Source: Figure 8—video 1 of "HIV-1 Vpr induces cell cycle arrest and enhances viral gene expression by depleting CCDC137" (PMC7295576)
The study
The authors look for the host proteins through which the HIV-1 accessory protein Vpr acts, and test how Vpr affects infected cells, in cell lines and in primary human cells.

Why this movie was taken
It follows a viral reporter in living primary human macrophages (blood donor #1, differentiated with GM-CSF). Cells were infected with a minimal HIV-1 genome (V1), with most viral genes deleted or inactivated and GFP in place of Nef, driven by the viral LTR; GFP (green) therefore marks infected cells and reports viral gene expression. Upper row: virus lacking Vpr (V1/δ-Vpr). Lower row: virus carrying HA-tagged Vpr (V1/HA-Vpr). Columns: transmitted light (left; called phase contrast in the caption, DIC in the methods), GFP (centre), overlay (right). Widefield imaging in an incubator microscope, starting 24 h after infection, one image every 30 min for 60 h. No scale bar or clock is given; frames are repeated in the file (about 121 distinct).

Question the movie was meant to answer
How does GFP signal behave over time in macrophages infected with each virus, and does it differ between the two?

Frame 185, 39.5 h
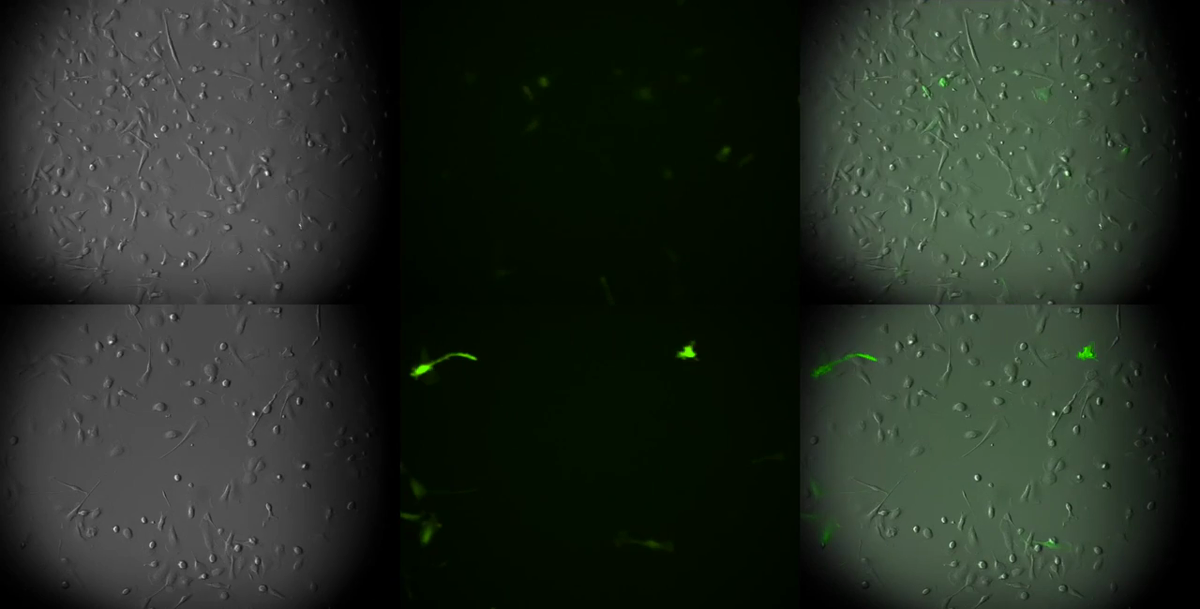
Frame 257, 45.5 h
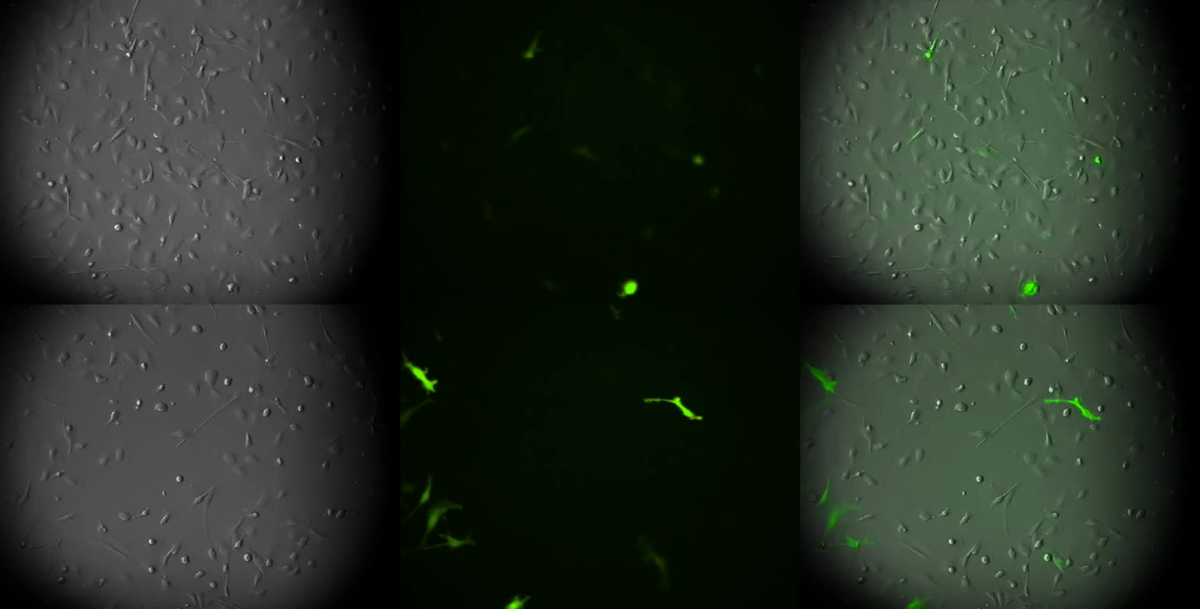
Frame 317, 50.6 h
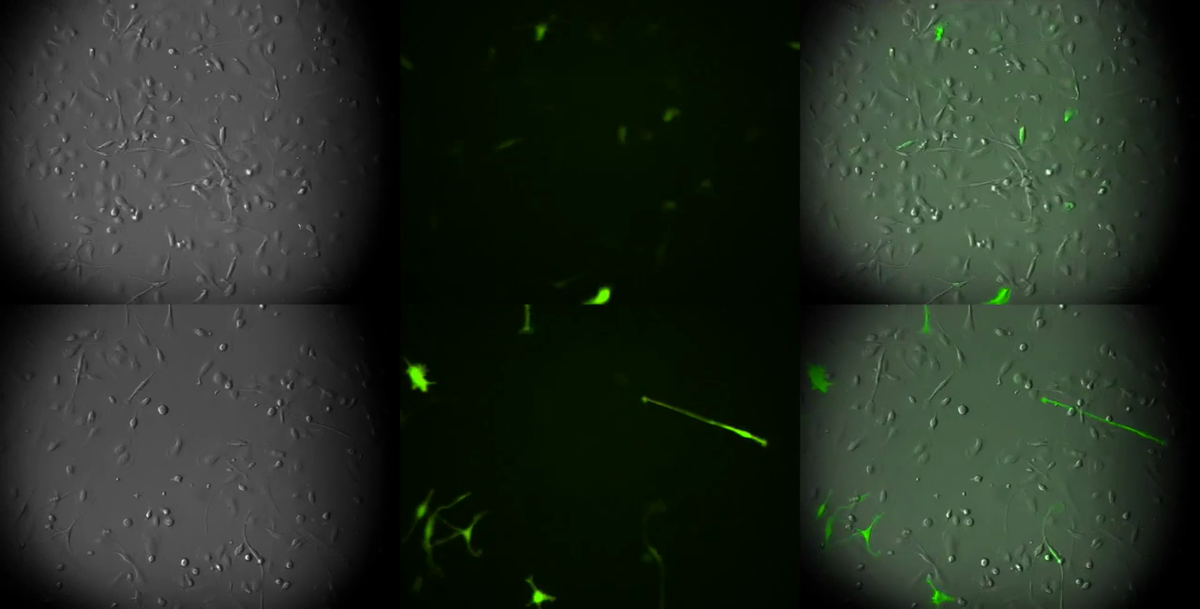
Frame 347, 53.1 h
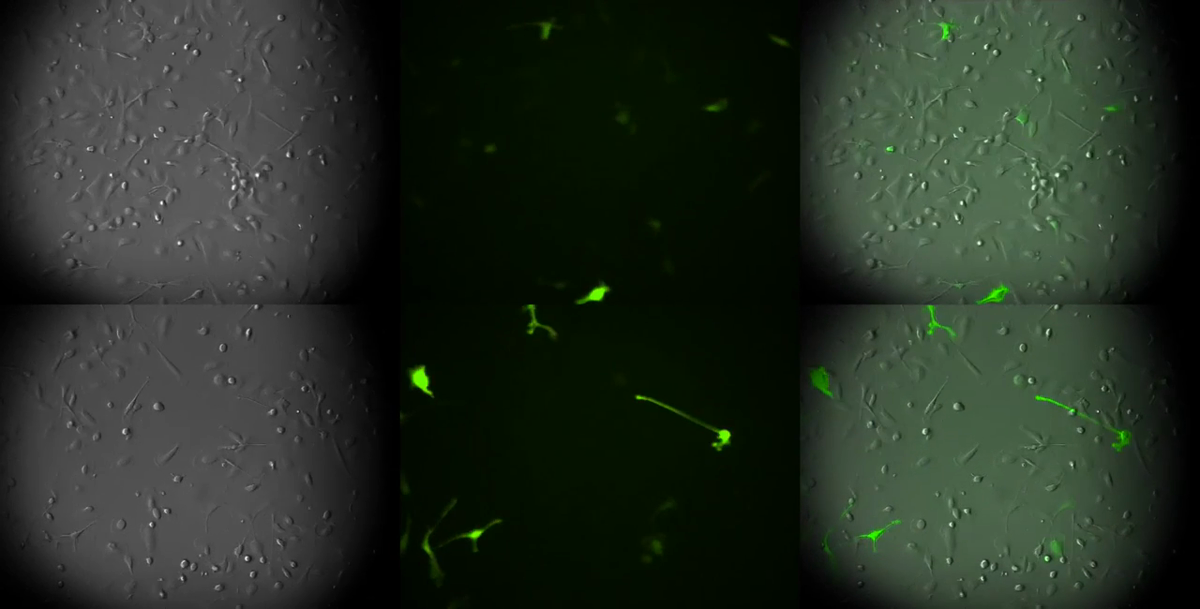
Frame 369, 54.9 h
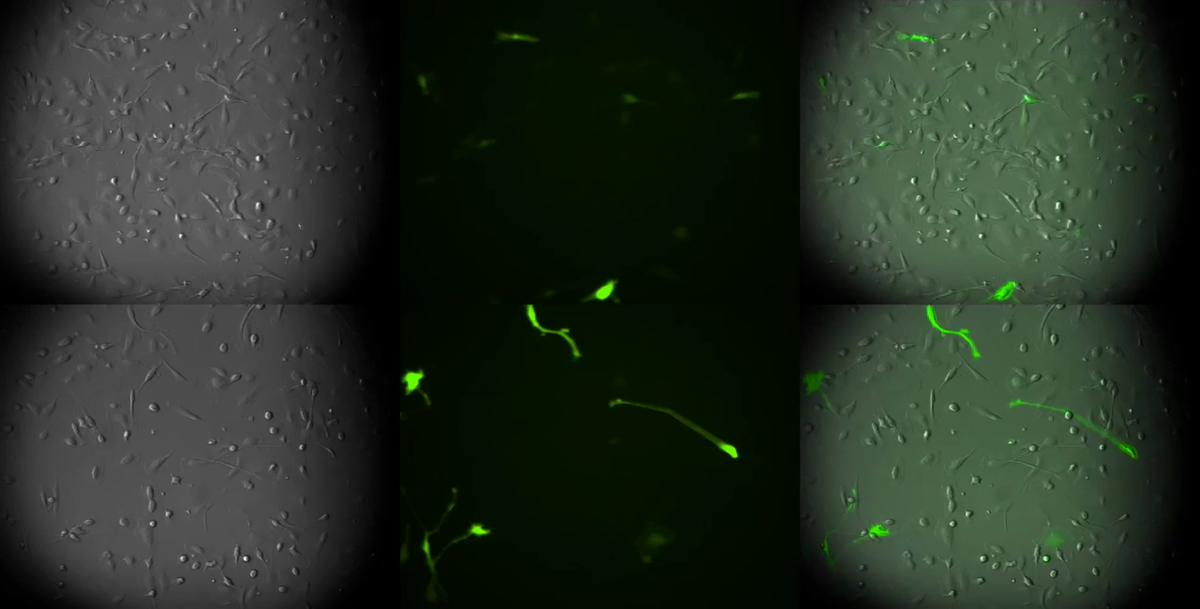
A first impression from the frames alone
The repeated bright cells without Vpr at one edge may be a single returning macrophage. Seen: the bright cell present from about 44.5 h slips out near 58-60 h, but a thin bright sliver remains along that edge at 60.0, 60.5, 61.6 and 63.4 h. The 'newcomer' then appears at 65-66 h only a short way along. A moderately bright cell also sat near there at 35.9-37.7 h. Inference: one cell may have hovered across the crop boundary, so strong expression without Vpr may rest on fewer independent cells at this edge than my notes imply. Other moderate expressers elsewhere still show Vpr is not essential. This also bears on whether rounding at 69.5 h is a second reversible rounding of one cell.

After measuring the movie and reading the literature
One edge macrophage may have been counted twice
In the culture without Vpr, the very bright macrophage that left the picture at about 59.5 h and the one that appeared beside the same spot at about 64.5 h may well be one cell that lingered just outside the crop, because slivers of green show at that edge in between, but the movie alone cannot prove it.

The question is how many macrophages lie behind the bright GFP signal at the lower edge of the Vpr-less field. What settles it, the uncropped field, is not available, so identity is inferred.

The observation holds. A saturating cell enters at 44.0 h, drifts left and sinks below the crop by 59.5 h. Green slivers show in 6 of the next 9 images, and at 64.5 h a bright sliver 40-46 px to the left grows into a whole cell. The slivers lie in the upper field, recur in the overlay, and the field never jumps by more than 2 px. So cells moved, not the camera.

Is it one cell? My strictest test does not show it. I drew virtual edges through fields where bright cells can be followed. A return after 3-7 h, displaced sideways by 30-60 px as here, was the same cell in 14 of 31 resolved events, and in 12 of 27 when slivers also showed. Slivers, the first reader's key evidence, do not tell one cell from two. Two lobes at 60.5-62.5 h, three near-dark images and an unusually large step also count against. Without the shift condition the same cell returned in 107 of 139; edges overlap, so events are not independent.

I still lean to one cell, at about 65%, because the test fields are richer in bright cells (6-27 bright objects in the last frame against 4), and no other cell saturates away from this edge before 73.5 h. The matching compact shape before and after is weak support, as bright cells overlap in size. Whether the dimmer cell at 35-38.5 h belongs to it is open.

What would change? If it is one cell, saturating GFP without Vpr before 73.5 h rests on one cell in this field, not two. Either way three other cells later reach peaks of 232-237 away from the edge. Reversible shape change does not need the identity: in its first visit the cell goes from eccentricity 0.69 at 45.5 h to 0.96 at 48.5 h and 0.51 at 56 h, though partly cut by the edge at 48.5 h.

The paper's claim is untouched: it rests on flow cytometry, FISH and RNA, not on counting cells here. Cells walking out of view is a recognised limitation (PMC9612557). What remains is a counting caution for one cell in one movie.

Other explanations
Two independent bright cells crossing near one point: about 33%. For: two lobes at 60.5-62.5 h; 3 of 9 near-dark images; a 40-46 px shift, with >=42 px in 1.5 h in 0-3% and >=46 px in 5 h in 9-11% of bright-cell steps in this movie; matched virtual-edge returns were a different cell in 17 of 31. Against: no other saturated cell away from the edge before 73.5 h.
Stage shift or crop jitter: under 1%; registration <=2 px.
Bleed from the lower culture: under 1%; its process meets the join at x about 530-550 and the slivers lie above the join.
Compression ghost: about 1%; slivers change between images and recur in the overlay.
Division of one cell: under 1%; none seen in the visible part.

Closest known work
Nearest: PMC9612557 (opened), the 'cell-losing problem': cells walk out of a limited field in long time-lapse. Same limitation; differs in mouse embryonic stem cells and in loss rather than return and double counting.
PMC7295576 (opened): same movie, population claim only.
PMC4594015 (opened): HIV-1-infected macrophages are less motile in 2D through Nef; here GFP replaces Nef, so that effect is not expected; nothing on field edges.
PMC6703422 (search abstract only): Vpr in macrophages, another mechanism.
What is left as new: only the identity note on this one cell in this one movie.

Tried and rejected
Stage jump (<=2 px). Overlapping rows. Brightness matching: green saturates, so only red mean and saturated fraction were compared. Size as an identity mark: compact bright cells overlap in size. Slivers as an identity mark: equally common for different cells. First virtual-edge run under-detected distinct frames (e.g. 80 of 121) and counted broken tracks as different; its edge tally was replaced by checks, and its step statistics are used only for the main movie (113 of 121 images found). A first script ran out of memory. Searches found no direct paper on double counting of returning cells.

